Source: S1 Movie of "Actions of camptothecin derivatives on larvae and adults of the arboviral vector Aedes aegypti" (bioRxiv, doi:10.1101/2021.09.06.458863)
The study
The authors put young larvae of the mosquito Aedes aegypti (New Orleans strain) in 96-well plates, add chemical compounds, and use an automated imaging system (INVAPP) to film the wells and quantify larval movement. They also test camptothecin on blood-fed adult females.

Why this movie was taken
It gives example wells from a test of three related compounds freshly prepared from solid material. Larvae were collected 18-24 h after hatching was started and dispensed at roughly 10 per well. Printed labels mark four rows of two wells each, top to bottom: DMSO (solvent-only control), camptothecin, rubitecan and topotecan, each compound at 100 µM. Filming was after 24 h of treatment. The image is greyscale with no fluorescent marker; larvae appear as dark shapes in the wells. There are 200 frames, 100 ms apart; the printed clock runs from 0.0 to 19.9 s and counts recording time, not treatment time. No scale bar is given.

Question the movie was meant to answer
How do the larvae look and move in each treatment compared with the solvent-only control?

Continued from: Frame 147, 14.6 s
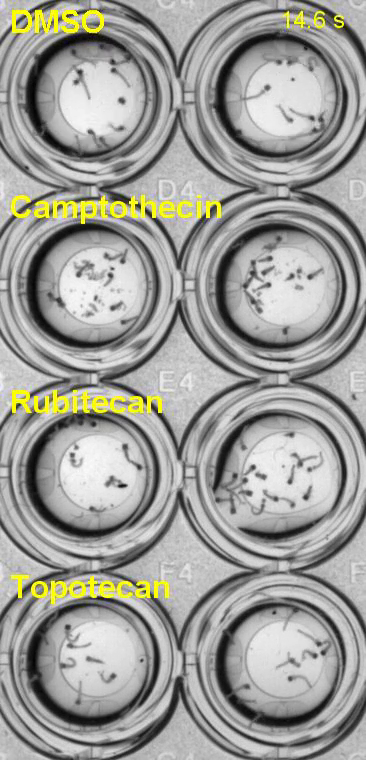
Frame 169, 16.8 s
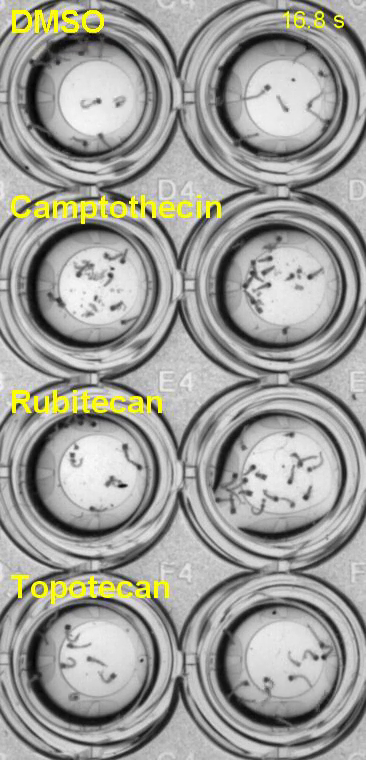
A DMSO larva that has been compact for over two seconds now proves to be a capable swimmer. In the left well it keeps its dot-like shape until 15.8 s, has opened into a loop by 16.0-16.1 s and is stroking. This supports a near-vertical resting posture over sustained contraction. It starts before a newcomer from the lower wall reaches it; their bodies cross by 16.4 s and are separate and bent by 16.8 s, so contact was not needed for the bout, though it may have prolonged it.

A straight larva meanwhile glides head-first from the lower wall by about one and a half body lengths in 0.7 s, and by over two within a second, and continues toward the opposite side, while parked neighbours barely shift. Sustained travel without visible bending again fits mouth-brush thrust.

In topotecan, right-well larvae coil, straighten and relocate, and a straight left-well animal rests until about 16.7 s, then is coiled at 16.8 s; its hooked neighbours stay fixed. Camptothecin bodies show no movement. Rubitecan bodies show no strokes, although the left-well larva that had slowly raised its tail lies somewhat flatter by 16.8 s, so its bend was partly reversible.

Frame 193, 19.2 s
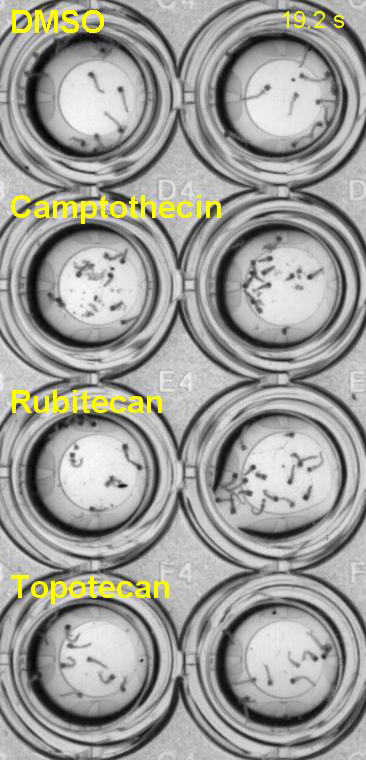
DMSO larvae still combine self-propelled gliding with bouts of stroking. In the left well, a straight larva advances head-first by about a body length from 17.2 to 18.0 s, slowly swinging its trunk without folding, as expected if mouth-brush thrust drives it. Three heads lie close together by 18.4 s; by 18.8 s one straight animal points away and glides off. In the right well, a newcomer folds its way up beside a wall-side larva, lies parallel to it at 18.0 s and leaves, while the resident keeps its place until after 18.8 s. Another has kept exactly the same place and posture since filming began, despite several larvae coming head to head with it. It may be in a very long rest, or it may be a dead or moribund control animal, so stillness alone does not identify a drug effect.

Topotecan larvae also retain bouts and rests: right-well animals coil at 18.2 and 18.8 s and relocate, while the hooked left-well animals hold their curves.

Camptothecin and rubitecan bodies keep their places. The rubitecan larva that swam earlier has now lain still for nearly twelve seconds, so its bouts may have given way to rest or exhaustion. Camptothecin's lasting stillness fits death or profound paralysis, which only a touch test could separate.

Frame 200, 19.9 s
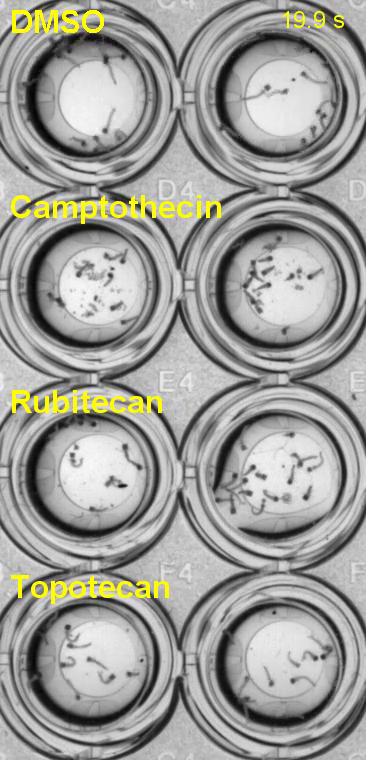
A DMSO larva shows again how abruptly rest gives way to swimming. In the right well, a straight animal near the centre holds until 19.6 s, throws its trunk into an S by 19.7 s and by 19.8 s lies beside the head of the long-parked larva, which does not respond and has not moved throughout. In the left well, two straight animals advance head-first toward the upper wall by up to about a body length, probably by mouth-brush thrust.

Topotecan larvae still change posture and place, including one that bends repeatedly near the side wall of the left well, while most hooked neighbours hold their curves.

The rubitecan swimmer, extended and still since 7.4 s in the lower middle of the right well, coils between 19.8 and 19.9 s. It can therefore rest for over twelve seconds and then launch a new stroke, as DMSO larvae do after shorter rests, so its stillness was not death. Camptothecin bodies remain fixed to the end. Overall, movement is abolished in the camptothecin wells, nearly so with rubitecan apart from one clear swimmer, and retained by many but not all topotecan larvae; the movie cannot show why.

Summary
Mosquito larvae swim when motor neurons excite the left and right body-wall muscles in turn, so movement reports nerve, muscle and metabolism working together. DMSO larvae alternated rapid folding strokes (about 0.1-0.3 s per phase), straight-bodied head-first glides and rests throughout. Strokes turned or relocated them (6.4-7.7 s, 12.6-13.1 s). Glides carried one over two body lengths in a second (15.0-16.0 s); in other work mouth brushes are the main driver of straight swimming (PMC4022429), though here they are unresolved. Some rested for seconds and then launched bouts abruptly, with or without a neighbour close by. One right-well DMSO larva never moved.

Topotecan larvae kept all three behaviours, including gliding at 9.3-10.1 s, but several in each well held curved postures. Rubitecan bodies were almost all still. One right-well larva swam from the upper wall to the lower middle in eight bouts about 0.7 s apart (2.2-7.3 s), rested, and coiled at 19.9 s. One left-well larva bent only slowly, over seconds. Camptothecin bodies showed no strokes or glides from 0.0 to 19.9 s. Camptothecins trap topoisomerase I on DNA and damage the midgut of caterpillars (PMC8157707), so lost movement is probably secondary to tissue damage, which this movie cannot test.

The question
The movie answers clearly for these wells. Compared with extended, active DMSO larvae, camptothecin larvae look shorter or crumpled, lie among specks and do not move. Rubitecan larvae are nearly all immobile in bent or straight postures, with one clear swimmer. Topotecan larvae still swim, glide and rest, although many are curved and the left well is much less active than the right. Comparing 0.0, 3.9, 9.3, 13.1 and 19.9 s shows this: camptothecin bodies match throughout, while DMSO and many topotecan larvae are rearranged. It answers only partly for effect size, because there are two wells per treatment, and it cannot separate death from paralysis or explain topotecan's weaker effect.

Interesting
1. One rubitecan larva swims about two and a half body lengths over bodies that do not respond, then rests for over twelve seconds. It may have taken in less compound or be affected later. I am confident of the swimming, not of the cause. A dose series, tracking each larva over hours and touch tests would help.

2. Hooked topotecan larvae in both wells hold their curves for most of the movie while others swim, whereas resting DMSO larvae are mostly straight. One curved right-well animal is carried along beside a glider without changing shape (9.3-10.1 s), and one left-well hook tightens by 10.9 s, so some are inert and some retain muscle activity. This could be uneven partial impairment. Confidence is low to moderate. Touch tests and tracking each larva over hours would help.

3. Isolated camptothecin bodies are about two thirds to three quarters as long as straight DMSO larvae, and several rubitecan bodies are also short while others remain extended. They may have died earlier and begun to break down, or stopped growing. Confidence is low, because posture, precipitate and debris confuse the outlines. Time-lapse through the 24 h, viability staining and measurement of body length and gut tissue would distinguish these.

